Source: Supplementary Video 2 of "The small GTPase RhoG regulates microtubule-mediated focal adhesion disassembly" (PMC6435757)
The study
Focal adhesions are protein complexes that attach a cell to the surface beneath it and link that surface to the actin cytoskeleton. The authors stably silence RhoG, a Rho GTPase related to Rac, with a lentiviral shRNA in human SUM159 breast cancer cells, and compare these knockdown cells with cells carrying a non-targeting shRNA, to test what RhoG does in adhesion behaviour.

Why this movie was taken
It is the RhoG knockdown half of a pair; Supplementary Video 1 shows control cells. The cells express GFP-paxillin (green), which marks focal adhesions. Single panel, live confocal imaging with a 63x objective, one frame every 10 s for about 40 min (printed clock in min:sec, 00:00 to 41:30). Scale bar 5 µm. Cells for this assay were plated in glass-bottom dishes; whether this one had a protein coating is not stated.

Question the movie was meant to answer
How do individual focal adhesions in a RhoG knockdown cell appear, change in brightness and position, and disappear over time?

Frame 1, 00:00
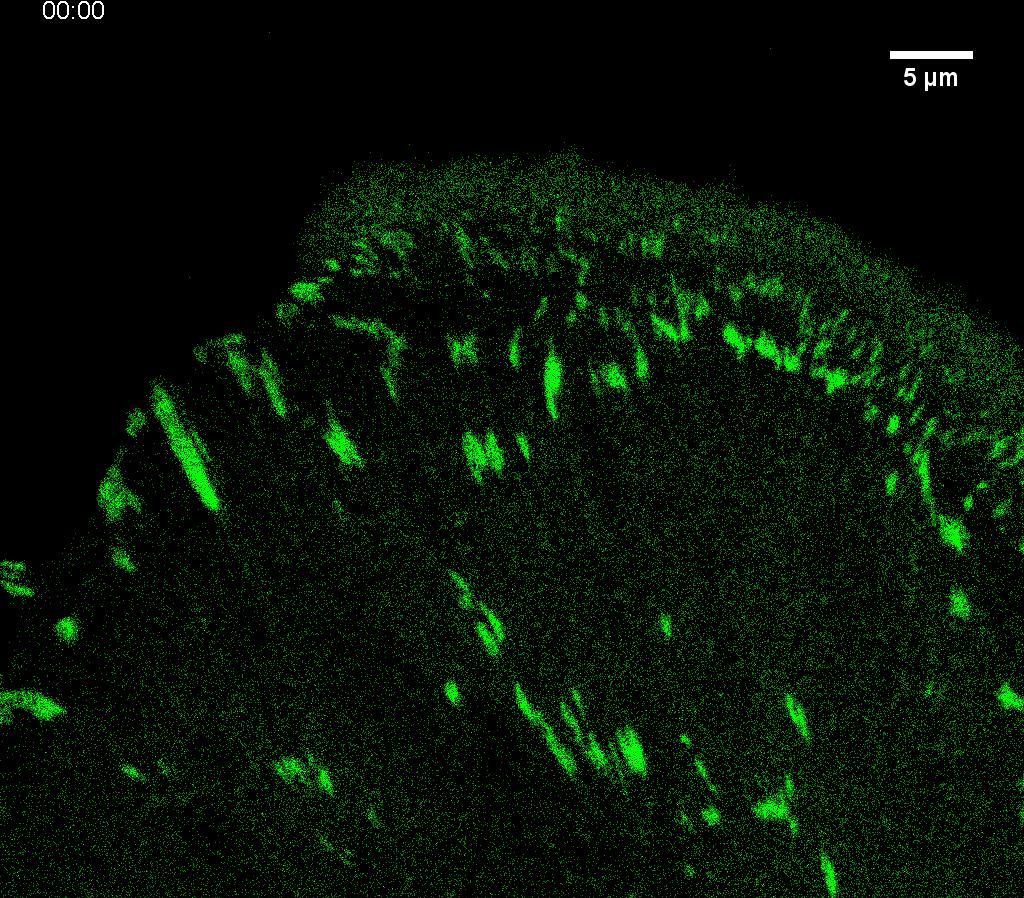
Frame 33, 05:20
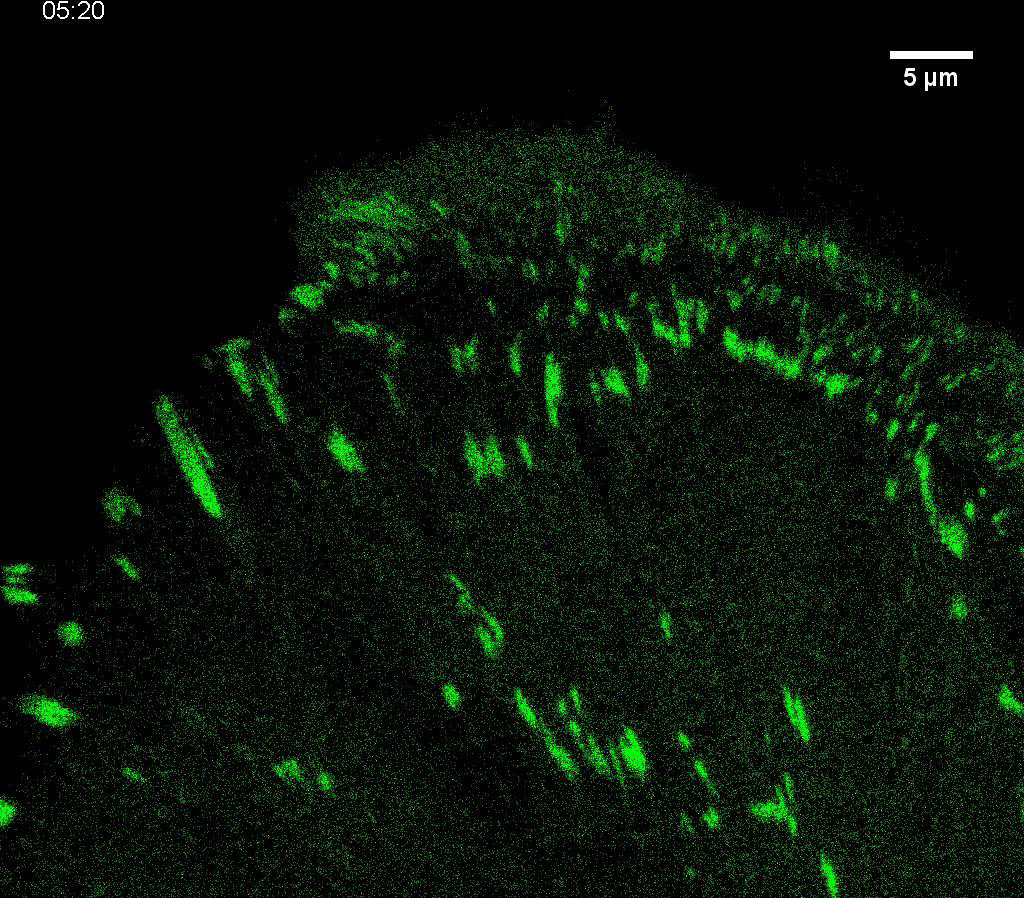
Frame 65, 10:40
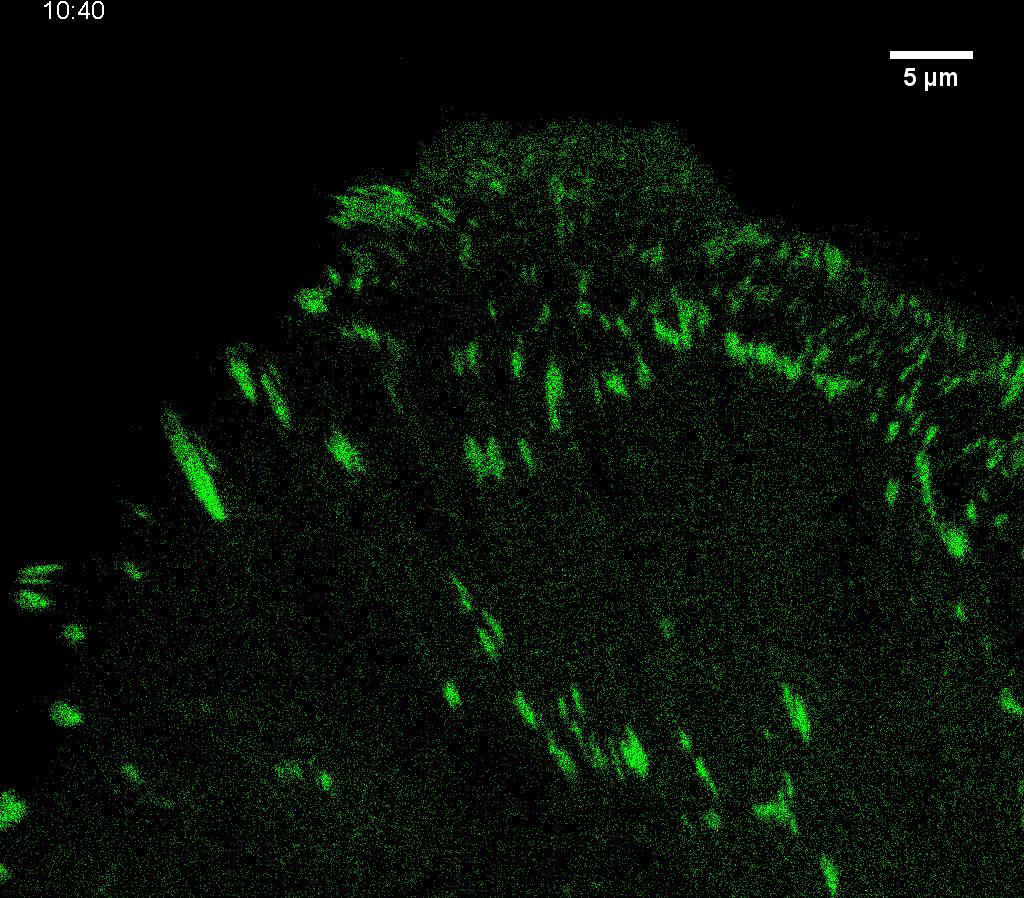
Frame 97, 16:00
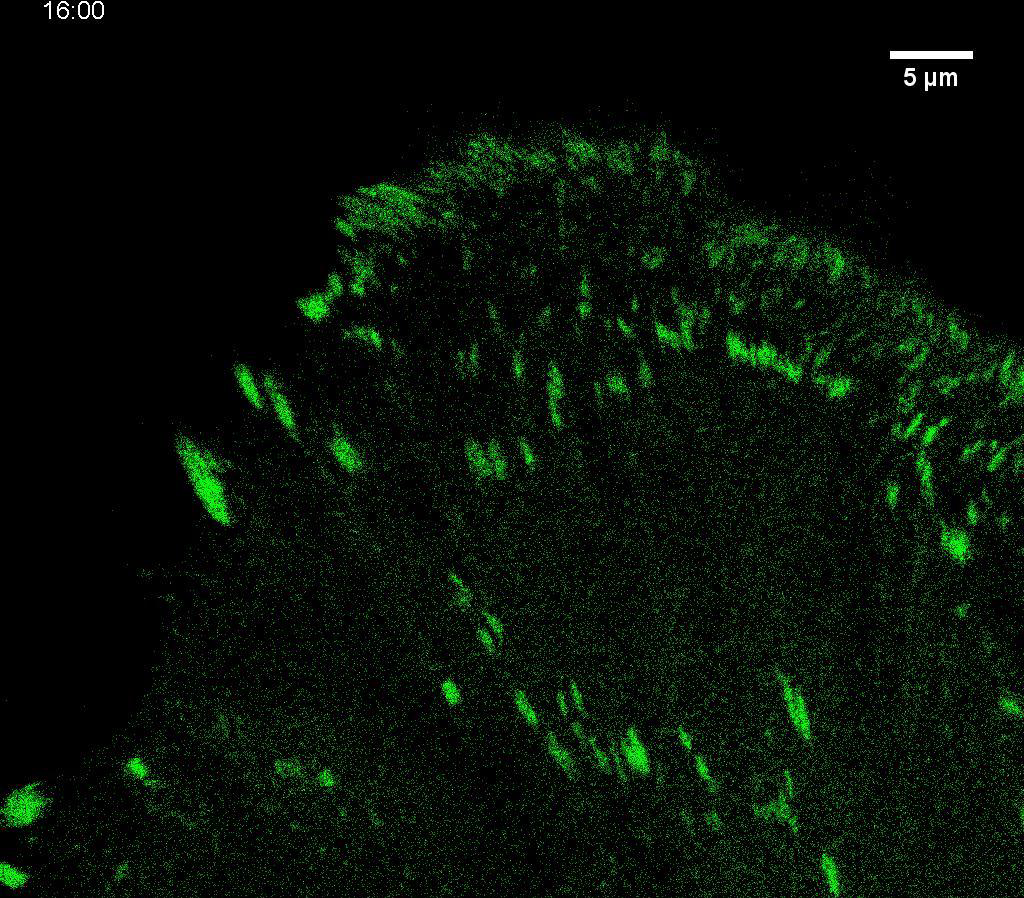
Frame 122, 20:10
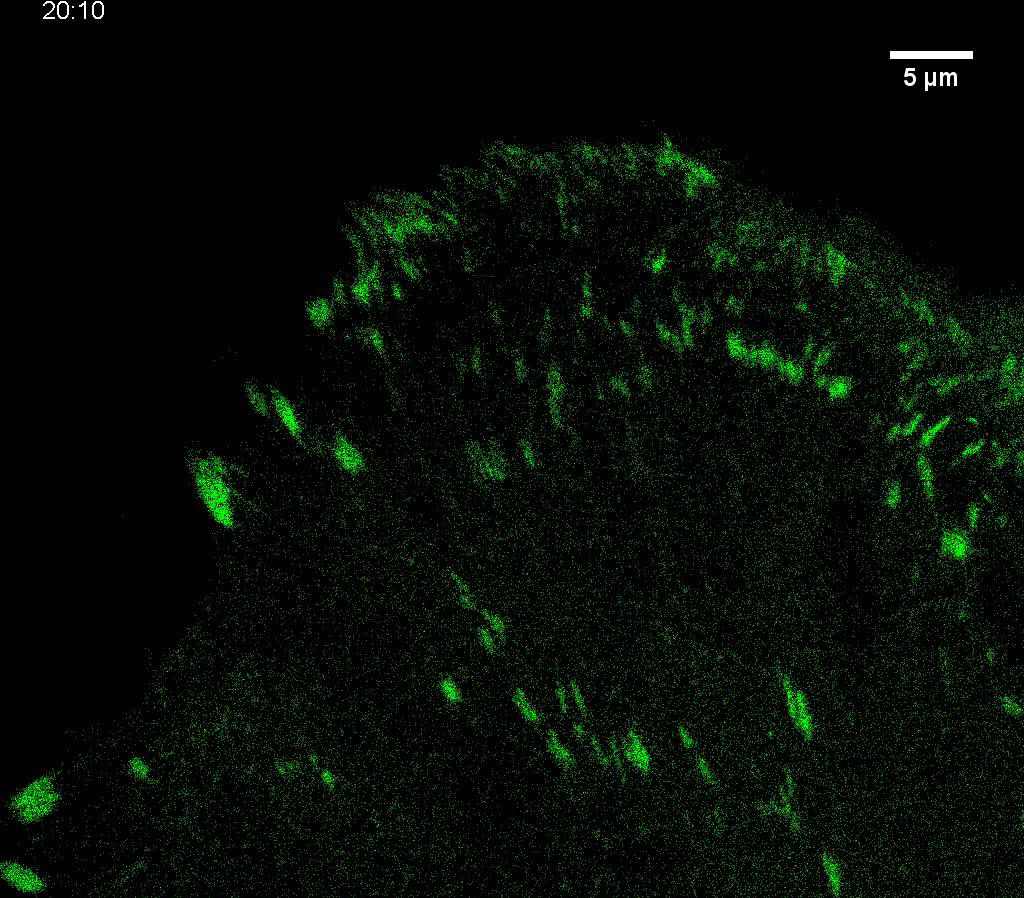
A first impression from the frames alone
One adhesion reverses direction, losing its outer end for about 25 min and then extending a tail back outward. The frames show the streak shortening from its outer end to a compact wedge by about frame 150. A thin paxillin tail then extends outward from its tip between about frames 165 and 185, into a new pointed protrusion and close to the starting length. The tail thickens while the older inner body thins and forks, so paxillin's centre of mass moves outward within one continuous structure. Adhesions are usually described as growing inward along the pull or shrinking from an end, so regrowth from the shrinking end is less usual. Inference: a surviving actin bundle or integrin track may template reassembly once protrusion resumes. Alternatively, a separate new adhesion forms at the protrusion tip and joins the old one.

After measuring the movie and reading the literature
Returning cell edge rebuilds some adhesions on old sites
In one cell whose edge pulled back and returned, one long anchor regrew along nearly its old line and four of six neighbouring anchors that had vanished came back, and stayed, on or close to their old spots.

Limits first. This is one cell and one retraction-return cycle. Integrin, actin and membrane were not imaged, so no cause is tested. The position match was not repeated without the main streak or with drift corrected.

The first reader's description holds. A long paxillin streak shortens from its outer end, 8.6 to 4.2 um over about 24 min, while its inner end stays bright as a wedge. When the edge advances, signal runs outward about 7 um in roughly three minutes, and the structure ends at 9.8 um. The wedge then fades, so the centroid moves outward.

Regrowth is mixed. A faint tail joined to the wedge appears first, frames 168-174; its outer end then brightens into a patch from frames 176-180, with a dimmer bridge. The old body does not reverse; paxillin is recruited again over old ground, within about 0.4 um of the former line.

Neighbours behave partly alike. Of six flank adhesions that vanished, four returned lastingly on or near their old sites, one only briefly, and one is ambiguous. Judged by last position before loss, three of five match within about 4 px. The map of last adhesions matches the re-formed map at r=0.55, above all 160 larger shifts (maximum 0.394); a second version agrees. A few noisy GFP pixels remain at five of six old outlines in the gap and are not a compression ghost.

Evidence against: residue maps do not exceed every shift, one residue patch matches no adhesion, one new adhesion has no former site, and simple averages gave only r=0.30.

I favour footprint reuse, about 0.6: something left on the glass recruits paxillin when membrane returns. A surviving actin bundle (0.2) could explain the streak but not isolated neighbours. A membrane lifted just above the focal plane is not fully excluded.

No other movie shows the whole event (0 of 3). Weak site reuse appears in one region each of Video 3 (control) and Video 4 (knockdown), not in their other regions; Video 1 is not testable. Nothing points to RhoG.

The source passages and Figs 2 and 4 report rates, lifetimes and protrusions, not this. The principle is in print: PMC10920918 shows paxillin recruited to beta5-integrin retraction fibres on respreading. What I did not find is refilling of a partly surviving adhesion from its inner end. Imaging beta5 or beta1 integrin, membrane and F-actin together would settle the cause.

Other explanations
1. A surviving stress fibre or actin bundle directs outgrowth of the streak: about 0.2. For: the tail joins the wedge and follows nearly its line. Against: isolated neighbours with no visible remnant also return. Actin not imaged.
2. Independent new adhesion at the protrusion tip that joins the old one, with neighbours returning because edge geometry and pull are similar: about 0.12. For: the tip patch brightens separately with a dim bridge; not all sites match. Against: the thin tail comes first; map match exceeds all shifts.
3. Membrane lifting and settling out of one confocal plane: about 0.06. For: cell-free area is judged only by paxillin. Against: loss follows a moving edge while the wedge stays bright.
4. Codec ghost or drift: about 0.02. Against: checks.

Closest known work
Nearest: PMC10920918 (opened, passages). C2C12 cells leave paxillin-negative, beta5-integrin-positive retraction fibres, and paxillin is recruited to that scaffold when the cell respreads across them (15 adhesions, 3 experiments). Same: paxillin lost then regained on a persistent track. Differs: integrin imaged there, not here; other cell type; no refilling of a partly surviving adhesion described in the passages read.
PMC8257581 (opened, passages): MDCK cells leave lasting footprints with fibronectin and laminin that steer later movement. Differs: whole-cell paths, not single adhesions.
PMC4167701 (opened, passages): filopodia shaft beta3-integrin adhesions elongate when overrun and mature with protrusion-retraction cycles. Differs: start from filopodia.
PMC7614879 and PMC10325090 (abstract openings only): retraction fibres as memory across mitosis; model of adhesion elongation under an actin fibre.
Left as new: one partly surviving focal adhesion refilled outward from its inner end, with neighbours returning in the same cycle.

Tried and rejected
Rejected: codec ghost (pixel persistence), drift, pure separate-spot fusion (tail comes first). Could not be supported: knockdown specificity; general site reuse in other movies. Failed or weaker: automatic scale bar; early-late correlation of simple averages, r=0.30, where adhesion sliding and the surviving streak blur the match; residue maps, which do not exceed every shift. Not run: map match without the streak, drift-corrected positions, blind scoring of all adhesions.

